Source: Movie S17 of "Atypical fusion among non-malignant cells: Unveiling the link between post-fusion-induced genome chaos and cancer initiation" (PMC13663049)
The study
The authors co-culture two populations of non-transformed human M13SV1 breast epithelial cells, one with H2B-GFP and one with H2B-mCherry, pick double-fluorescent hybrid clones that arose by spontaneous cell fusion, and follow the clones at early (4–6) and late (20–22) passages.

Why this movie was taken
It belongs to the live-cell records used to follow individual hybrid cells and their daughters. The images appear to be overlays of phase contrast (grey) with the green and orange fluorescence channels; H2B labels chromatin, so the yellow-green signal marks nuclei. A black arrow in the first frame appears to mark the cell to follow. From its appearance it was taken on the Incucyte system (20× objective, one image every 15 min for up to 72 h, after a double thymidine block and release), but this is not stated for this file. Single panel; no printed clock or scale bar in the frames shown. Clone and passage are not given.

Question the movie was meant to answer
What does the marked hybrid cell do over the recording, whether and how does it divide, and what becomes of it and any progeny?

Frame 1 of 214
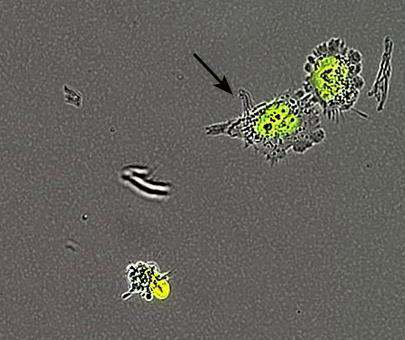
The marked cell is a hybrid breast epithelial cell in interphase, attached and spread, and it carries chromatin that originally came from two parents. Its nucleus gives the mixed H2B-GFP and H2B-mCherry signal, as expected if histones from both parental lines now load onto one shared genome. The signal fills a single broad oval nucleus broken by several dark, rounded gaps, probably nucleoli, so the chromatin is decondensed and the nucleus is not in mitosis. The cell looks polarised, with narrow tail-like processes at one end and thin, ruffled lamella at the other, next to a second hybrid. That neighbour also has a large labelled nucleus and is ringed by rounded protrusions. A third, distant cell is shrunken and knobbly, with a small, bright, compact nucleus pushed to one side; it is probably dying or poorly attached.

Fusion adds two genomes together and usually two sets of centrosomes. In other polyploid cells, extra centrosomes can build multipolar spindles, missegregate chromosomes or make cytokinesis fail, although clustering them can still allow a bipolar division. The H2B labels will report how this cell condenses and partitions its chromatin. DNA content and cell-cycle stage within interphase cannot be read from this frame, even if the cells were released from a thymidine block.

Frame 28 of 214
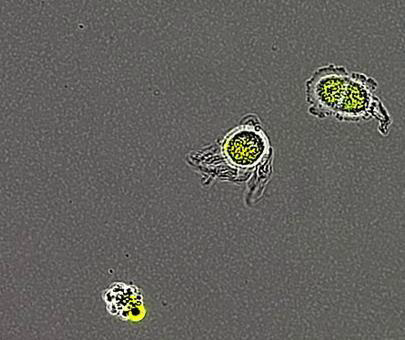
The marked hybrid has rounded up, almost certainly entering mitosis, and has stayed there without dividing. It was still spread at frame 10 but a smooth, phase-bright sphere from about frame 14. H2B-free strands cling to its side, but they swing to new directions from frame to frame, so they are probably loose material rather than anchored retraction fibres. In other cells, Cdk1 activity loosens adhesions while cortical actomyosin and osmotic pressure round the cell. The nucleolar gaps are gone and the H2B signal is speckled across the sphere, but no metaphase plate can be resolved, so spindle shape is unknown.

The neighbour rounded at the same frame, perhaps because of the thymidine release, into a sphere of nearly the same size, yet had cleaved into two by frame 22, after about 2 h if frames are 15 min apart. By frame 28 it has respread with two adjoining H2B masses inside what looks like one outline: either closely apposed daughters or a regressed furrow leaving a binucleate cell.

The marked cell has now been round for about 3.5 h. Its spindle checkpoint may be holding it while extra chromosomes or centrosomes are sorted out; the smooth surface argues against apoptosis so far.

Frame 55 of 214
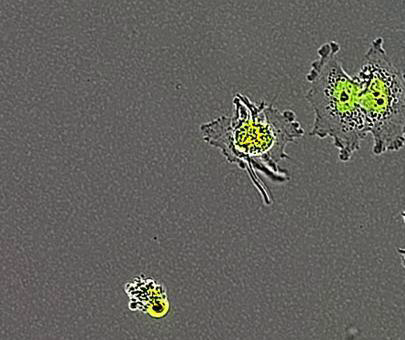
The marked hybrid has tried to cleave and failed. It is a smooth sphere through frame 33, nearly 5 h after rounding if frames are 15 min apart, but at frame 34 deep clefts split it into about three bodies, two rounded and one blebbing, each with some H2B signal. Furrows had therefore formed and chromatin had begun to spread apart, which favours anaphase followed by failed cytokinesis over slippage straight out of a checkpoint arrest. Three bodies suggest a multipolar spindle on extra centrosomes, though no spindle is resolved. The furrows then regress: a smaller lobe, joined by a neck containing H2B signal, persists through frame 37, and by 38 a single ovoid holds everything. Chromatin caught in the neck may have kept the furrow from closing. The duplicated genome thus stays in one cell, probably with extra centrosomes; by frame 55 it has lamellae on several sides around a still-domed body. The H2B signal is speckled, so whether it holds one nucleus, several or micronuclei is unclear.

The neighbour now looks more like two daughters than a binucleate cell: its nuclei have regained dark nucleoli, and its two halves spread apart with deepening clefts between them. H2B signal still meets at the midline, so a chromatin bridge or incomplete abscission remains possible. The shrunken cell shows no recovery.

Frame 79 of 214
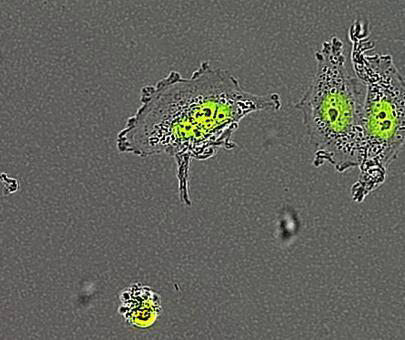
The marked hybrid has returned to interphase as one cell, so its first cleavage was abortive. It flattened by about frame 67, and dark, nucleolus-like gaps have reappeared in its H2B signal, so the chromatin has probably decondensed and rRNA transcription resumed. The chromatin lies in an elongated, lobed cluster, about 1.4 times the area of either neighbouring nucleus and split by clefts. Several nuclei or one multilobed nucleus would both fit: nuclear envelopes probably re-formed around chromosome groups that the failed three-way cleavage had begun to separate.

The cell is also motile again. It touched the nearer daughter around frames 59–67, then built a broad lamella on the opposite side while its contact thinned to a strand and was lost by frame 75. This resembles contact inhibition of locomotion, in which Rac-driven protrusion is redirected away from contact.

The neighbour's daughters have held separate nuclei since frame 59, with no visible chromatin bridge, but their cytoplasm still adjoins, so abscission is unproven.

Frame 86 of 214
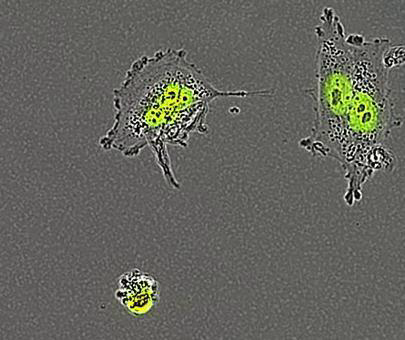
The marked hybrid is crawling away from its neighbours, and its rear has begun to let go. Its nuclei have moved nearly one nuclear diameter since frame 79. Its ruffling lamella stays on the far side, while the granule-filled process facing the neighbours remains broad through frame 84, then collapses within one frame to a narrow stalk and ends at frame 86 in a fine thread, probably a retraction fibre. Such an abrupt change suggests that myosin II contraction pulled cytoplasm back into the body while tip adhesions held. A second, strand-like tail stays extended, though whether it anchors the cell is unclear. The lobes and nucleolar gaps of the H2B cluster keep their arrangement as the cell moves, so this is a stable interphase architecture, with no sign of a new mitosis.

The neighbour's cleft closes from about frame 83, and by frame 86 the two nuclei touch within one apparent outline. Overlap of two daughters is one reading; incomplete cytokinesis leaving a binucleate cell, or re-fusion, would look the same, because phase contrast cannot resolve a membrane between them.

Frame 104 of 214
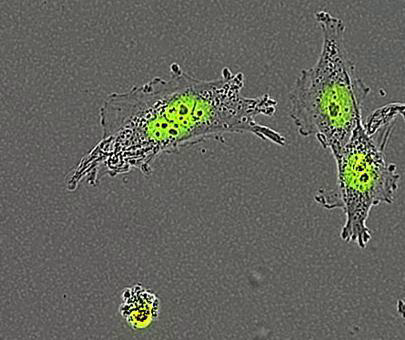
The marked hybrid completes its retraction and then reverses polarity, reaching back toward its neighbours. The thread seen at frame 86 is gone by frames 87–88, leaving a blunt corner. A new process sprouts from that corner at frame 89, fills with granular cytoplasm and grows into a broad arm with branching tips by frame 104. Rac-driven actin assembly probably restarted at the former rear, where adhesion sites or matrix left behind may favour regrowth. The strand-like tail meanwhile swings round to the opposite end. The cell has lengthened, with little net travel. Its H2B lobes are broader and their clefts and nucleoli clearer, as expected if the nuclei flatten with the cell. That favours several closely packed nuclei, though one lobed nucleus remains possible. It is still in interphase.

The neighbour's nuclei part from about frame 95, and by frame 104 a narrow waist divides two bodies, each with its own lamella. This strongly favours two daughters that had overlapped over one binucleate cell, although a thin bridge could persist.

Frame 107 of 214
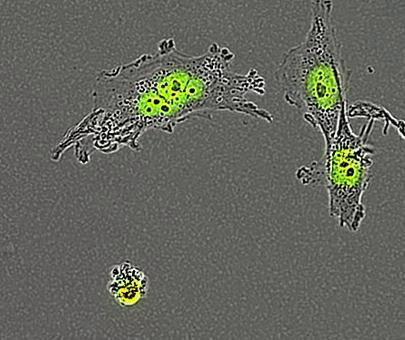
The marked hybrid has paused between bouts of migration: over about 45 min, if frames are 15 min apart, its arm toward the neighbours neither lengthens nor retracts, and once field drift is discounted its nuclei stay put. Ruffles still reshape along its upper margin, so actin is probably turning over without enough one-sided adhesion or contraction to move the body. The H2B signal keeps two clefts separating three lobes, each with nucleoli in the same relative places. Such persistence favours separate, tightly packed nuclei over folds that shift with cell shape, but connections out of focus cannot be excluded. The cell shows no sign of re-entering mitosis.

The neighbour's daughters are pulling further apart. The lower one's nucleus moves away from its sister's while its far end broadens into a lamella and its side lamella shrinks to ruffles, as if protrusion is being concentrated opposite the contact. Their connection stretches but persists, so adhesion or a residual bridge remains possible.

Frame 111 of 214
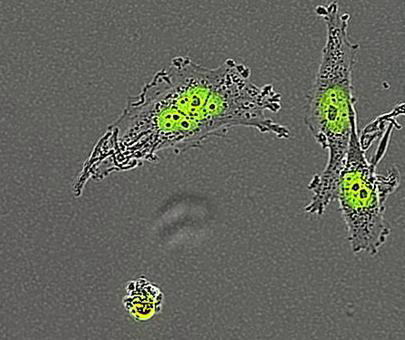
The marked hybrid is pulling in its rear while its front holds, which begins to resolve the pause. After correction for field drift, the arm toward the neighbours has barely advanced, but the thin sheet on the opposite side has drawn in, leaving a tapered, wrinkled tail, and the nuclei edge slightly forward. Myosin II contraction with weakening rear adhesions is a probable cause, though the tail tip stays attached. The three H2B lobes keep their clefts and nucleoli, so the cell remains in interphase, with its abnormal nuclear architecture intact.

The neighbour's daughters have stopped separating: both nuclei shift the same way and their spacing hardly changes. The upper daughter loses its side lamella and becomes spindle-shaped, with a process running down beside its sister into a branched, ruffling tip. That tip grew from the protrusion I assigned to the lower daughter, so it may belong to the upper one. The lower daughter also spreads a small ruffle on its other side. Whether contact or a residual bridge joins them remains unresolved.

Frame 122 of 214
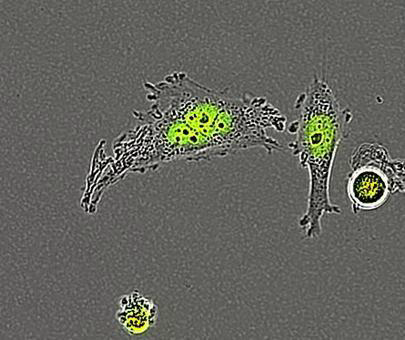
The lower daughter has almost certainly entered mitosis, giving the clearest contrast yet with the marked hybrid. It pulls its front lamella into a taper by frame 115, is rounding by 117 and is a smooth, phase-bright sphere from 118, with compact, speckled H2B and no nucleolar gaps. If frames are 15 min apart, this comes about 24 h after its parent cleaved, a plausible full cell cycle. It also parts visibly from its sister, which keeps the branched process. This strongly supports completed abscission and ownership of that process by the upper daughter.

The marked hybrid remains in interphase, its lobes and nucleoli unchanged; slow progression or arrest would both fit. It edges toward the upper daughter and its arm tip comes close to that cell by frame 122. The ridged strand that seems to join them at frames 117–118 is not a cell process: it hangs free from the upper daughter's side at 116, swings across the hybrid and is gone by 119. There is no evidence of fusion, as the nuclei stay apart. The upper daughter's far process retracts by 122.

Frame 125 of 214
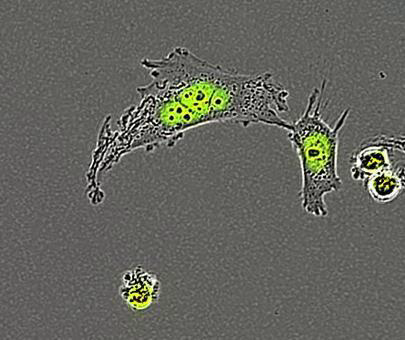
The lower daughter has divided: it is still one sphere at frame 124, and by 125 two rounded bodies of similar size meet at a deep cleft, each with its own H2B mass. Anaphase and most of furrowing therefore fell within one frame interval, presumably as an actomyosin ring closed between separating chromosomes. It had been round for only about 1.75 h, if frames are 15 min apart, against about 5 h for the marked hybrid's failed attempt. So this hybrid line can divide in two over successive generations, although abscission and equal chromosome shares are unproven.

The marked hybrid stays in interphase with its three lobes unchanged. It touches the upper daughter again from frame 123, so the contact recurs. The joining process tightens into a strand along a smooth, concave margin, suggesting actomyosin tension between anchored ends; membrane fusion is not shown. The upper daughter draws in its top, leaving probable retraction fibres, and shortens its lower process, but its prominent nucleolus argues against mitosis yet.

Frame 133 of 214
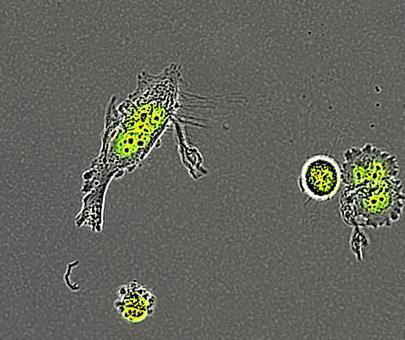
The upper daughter has almost certainly entered mitosis. It stays interphase-like through frame 132, tapering at both ends with its nucleolus still visible, then by 133 is a phase-bright sphere with speckled H2B, no nucleolar gap and fine retraction fibres. If frames are 15 min apart, it trails its sister by nearly 4 h, so the sisters' cycles have drifted apart.

The sister's progeny respread by 128 and regain nucleoli by 133. The upper one's H2B looks two-lobed, perhaps from missegregated chromosomes or a folded nucleus, and abscission is unproven.

The marked hybrid loses contact by about 127, then its arm narrows and collapses between 131 and 132, leaving parallel retraction fibres. Adhesion probably failed under myosin II tension, while the opposite tail broadens, hinting at another polarity reversal. The branched strand hanging from its side at 133 is probably loose material, since it also hung there at 130 and lay out of sight in between, so it is not evidence of new protrusion. The nuclei crowd together and look denser as the cell narrows, but the nucleoli persist, so this is retraction rather than mitotic entry so far.

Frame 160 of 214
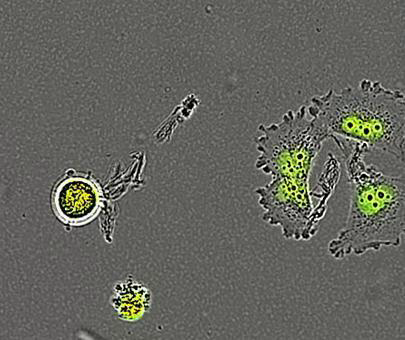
The marked hybrid has very probably entered a second mitosis, which weakens my suggestion of a lasting arrest. It contracts and domes by frame 142, spreads a lamella away from its trailing side through 151, then is a phase-bright sphere by 155. By 160 its clefts and nucleolar gaps have given way to speckled H2B. If frames are 15 min apart, this comes about 29 h after its failed division. Probably duplicated centrosomes make a multipolar spindle a risk, but no spindle or plate is resolved. Small surface blebs keep early death possible. A fragment without visible H2B stays where the tip of its retracted arm had been, probably torn off during retraction. Other strands beside the cell flip from side to side between frames 143 and 149, so they are probably loose rather than anchored.

The upper daughter furrows at frame 139, about 1.5 h after rounding. Its progeny regain nucleoli by 147, but their nuclei abut within an apparently shared outline, so abscission is unproven.

The lower daughter's progeny pull apart by 160, linked at most by thin strands. The upper one's H2B now forms one elongated nucleus, favouring folding over separate nuclei.

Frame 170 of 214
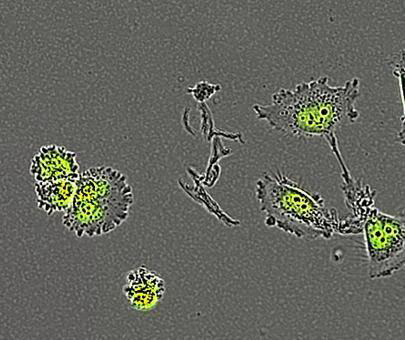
The marked hybrid has divided this time, apparently into three bodies at once. It stays rounded through frame 163, then at 164 bursts into lobes and blebs around a branched mass of H2B, with several chromatin masses by 165. By 167 two small round bodies and a larger, spreading one form a chain, and by 170 all three are flattening. The larger holds at least two H2B masses, making at least four in all, so it is probably binucleate or more. The likeliest cause is a multipolar spindle built on extra centrosomes, with one furrow missing or regressed; unequal chromosome shares are likely. No spindle was resolved and abscission is unproven. This resembles the three-lobed cleavage that failed at frame 34, but here the lobes persist. Respreading argues against the early death I left open. Rounding lasted just over 2 h, if frames are 15 min apart, against about 5 h before.

The H2B-free strands beside the hybrid come away by 167 and lie with the earlier fragment; they still shift shape, as loose material would, and their origin is unclear.

The upper daughter's progeny separate: their nuclei part by 165, their link thins to strands by 167–168 and is gone by 170, strongly supporting completed abscission.

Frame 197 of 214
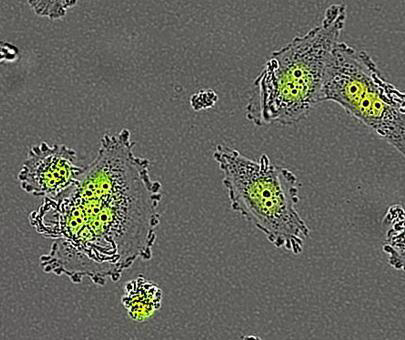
The marked hybrid's three-way division has partly reversed, apparently leaving two cells: a small daughter with one nucleus and a large one with at least three. The middle body, a separate lobe at frame 170, merges with the larger body by 179, and by 183 they share one spreading outline. A regressed furrow is likeliest, although re-fusion or overlap cannot be excluded. My three-body reading therefore described a transient stage of cleavage, not its outcome.

Nucleoli have returned in both cells, and the large cell keeps its nuclei clustered while it flattens, so both are in interphase. The small daughter looks nearly separate by 197, but abscission is unproven. A multipolar spindle with incomplete cytokinesis would explain this split; the small nucleus probably received fewer chromosomes, though H2B area does not measure ploidy.

The H2B-free strands by the neighbours mostly disappear by 188, leaving one compact fragment. The strands on the large cell drift in from outside and catch on its edge at frames 190–191, so they are loose material and not processes of this cell.

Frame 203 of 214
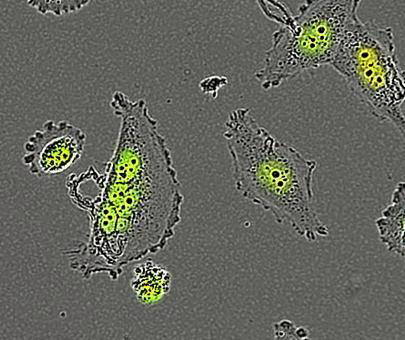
The hybrid's small daughter has probably completed abscission, leaving two cells. Its link to the large cell narrows to taut strands at frame 198, then to one through 201, fades at 202 and is gone by 203. That is nearly 10 h after cleavage if frames are 15 min apart. A stretched retraction fibre could look the same, so a midbody bridge is not proven.

The large cell has meanwhile polarised away from its sister. Its free side keeps a broad ruffling lamella, while the facing edge straightens, probably under actomyosin tension, and retraction fibres appear at its lower corner by 202. Its nuclei line up along this rear edge, and clearer clefts suggest four or five compartments, one small with its own outline. This fits chromosomes scattered by a multipolar division. Nucleoli persist, so it remains in interphase.

The small daughter stays unpolarised, with a ring of ruffles around a domed centre. Its nucleus covers only about a fifth of the area of the large cell's cluster, although doming makes it look smaller. Its persistent nucleolar gaps argue against mitosis, but its long-term viability is unknown.

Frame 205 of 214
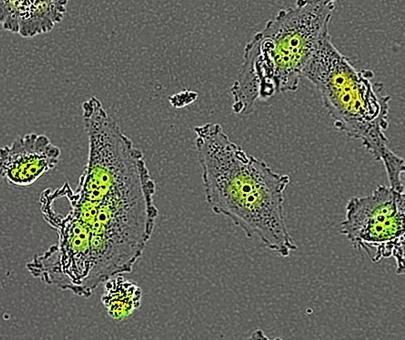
The large hybrid cell is spreading again at its lower corner, so its move away from its sister is not a steady front-to-rear crawl. Retraction fibres stood out there at frame 203, but by 204 a thin lamella covers their position, and by 205 it ends in a ruffling, branched tip. Fibres left by retraction keep adhesions, so actin assembly probably restarted along them. The opposite end draws from a forked edge into one taper, while the broad free-side lamella persists. Once field drift is discounted, the nuclei hardly move and keep their clefts and nucleoli, including the small compartment, so the cell stays in interphase.

The small daughter now looks polarised, which updates my last reading: its ruffles concentrate on one side while the nucleus lies against a smooth, phase-bright opposite edge. Its body has not travelled, so this may be only a first step toward migration. The sisters stay separate, with no link re-forming, which further supports completed abscission.

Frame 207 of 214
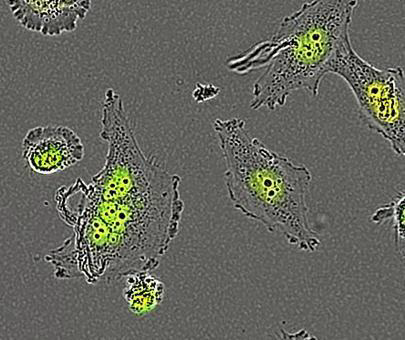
The large hybrid cell is concentrating protrusion on a narrower front. Its broad free-side lamella withdraws from the upper flank, which becomes a concave margin with probable retraction fibres between a slender arm and the remaining ruffled edge. Falling actin assembly there, with myosin II tension between anchored ends, would explain this. The lower corner fills into a smooth fan at frame 206, then shrinks to a notched, ragged sheet by 207, so the spreading I described was a brief fluctuation. Its nuclei keep their clefts and nucleoli. A faint H2B patch beside the middle nuclei persists through all three frames and may be a micronucleus, which would fit missegregation, but it is too dim to be sure.

The small daughter's nucleus and smooth rear shift slightly toward its ruffles after drift correction, perhaps beginning migration.

On an upper neighbour, the H2B-free strands swing around one attached end, as expected of a loose, passive fragment rather than an anchored process.

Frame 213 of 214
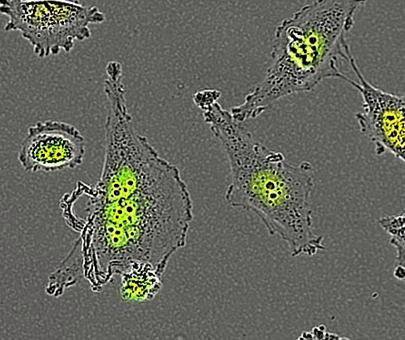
The large hybrid cell renews protrusion on its free side while both ends narrow, so the flank withdrawal I described at frame 207 was temporary. From frame 209 a thin lamella refills the concave upper flank, making one broad convex front by 213. Its upper arm lengthens into a knob-tipped stalk, and its lower sheet shrinks to a tethered taper, as expected if myosin II draws cytoplasm inward while tip adhesions hold. The lower margin also pulls in, and the shrunken cell touching it shifts with it toward the nuclei; adhesion is likely, engulfment is not shown. The nuclei stay clustered, with clefts and nucleoli preserved, so the cell remains a multinucleate interphase cell. The micronucleus candidate is still too dim to confirm.

The small daughter loses its polarity: its ruffles encircle a domed centre again by 212–213, so migration did not follow. Its nucleoli persist, and it remains separate.

Thus the marked hybrid's failed cleavage was followed, about 32 h later, by an abnormal one leaving two viable-looking but very unequal progeny; neither has divided again by frame 213.

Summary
(times assume 15 min per frame)

H2B-labelled chromatin shows this hybrid breast epithelial cell duplicating its chromosomes without completing division. It began with one broad interphase nucleus, rounded by frame 14 (about 3 h) and stayed round for nearly 5 h. At frame 34 (about 8 h) it split into about three H2B-containing lobes, but the furrows regressed and one ovoid cell remained by frame 38. It respread around a three-lobed nuclear cluster and migrated, retracting its arm and then regrowing a new one from the former rear.

It was round again by frame 155 (38.5 h), cleaved from frame 164 (about 41 h) and briefly formed three bodies with at least four H2B masses. Two bodies merged by frame 183 (45.5 h), probably through furrow regression. A small, apparently mononucleate daughter separated from a large multinucleate one by frame 203 (50.5 h). Both were in interphase at frame 213 (53 h).

A neighbouring hybrid rounded at the same frame and cleaved by frame 22 (about 5 h). Its daughters divided at frames 125 (31 h) and 139 (34.5 h), so bipolar-looking division continued alongside the abnormal lineage.

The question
The movie answers this partly. Fate is fairly clear: the marked hybrid divides abnormally twice. The first attempt cleaves and regresses (frames 34–38), and the cell returns to interphase with an enlarged, lobed cluster (frames 79–125). The second makes three bodies (frames 165–170), resolving into two very unequal cells (frames 179–203). Both remain attached at frame 213, neither having divided again. The authors list this same recording a second time, as Movie S8, and call the first event endomitosis followed by multinucleation after a failed division, which agrees with this reading.

The mechanism is unresolved. Lobes and furrows at frame 34 argue against simple slippage, but no spindle, centrosome or metaphase plate is visible, so multipolar spindles remain an inference in both mitoses. Nuclear number, ploidy and complete abscission are also unproven, and the daughters' long-term viability is unknown. No fusion between separate cells was seen, although re-fusion of the second division's lobes cannot be told from furrow regression.

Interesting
1. The first mitosis was the slow one: about 5 h rounded, against just over 2 h for the second and 1.5–2 h for the neighbour and its daughters. The neighbour rounded at the same frame and at nearly the same size, so synchronisation or cell size alone does not explain the delay. Checkpoint signalling from a disordered spindle may. The durations are fairly secure; the cause is a guess. Test unsynchronised cells with tubulin, centrosome and Mad2 reporters.

2. Failed division did not stop the cycle. In other cells, extra centrosomes activate p53 through the PIDDosome [PMC5287111]. M13SV1 cells were immortalised with SV40 large T [PMC2989327], which inhibits p53, so that brake may be missing. In other tetraploid cells, disrupting p53 hardly changed mitotic entry but made multipolar mitosis more common [PMC3208627], so p53 loss might explain the second division's shape better than its occurrence. This is speculative. A FUCCI reporter, p21 staining, centrosome counts and p53-competent hybrids would test it.

3. A compact H2B-free fragment stayed where the tip of the hybrid's retracted arm had been and persisted for about 15 h (frames 154–213). It may be a torn-off piece of cytoplasm; confidence is moderate. The many H2B-free strands are a different matter: they drift through the field from frame 1, before any mitosis, and swing or catch on cells passively, so they are probably loose material. Membrane and LifeAct reporters would show whether the fragment is sealed and has active actin.

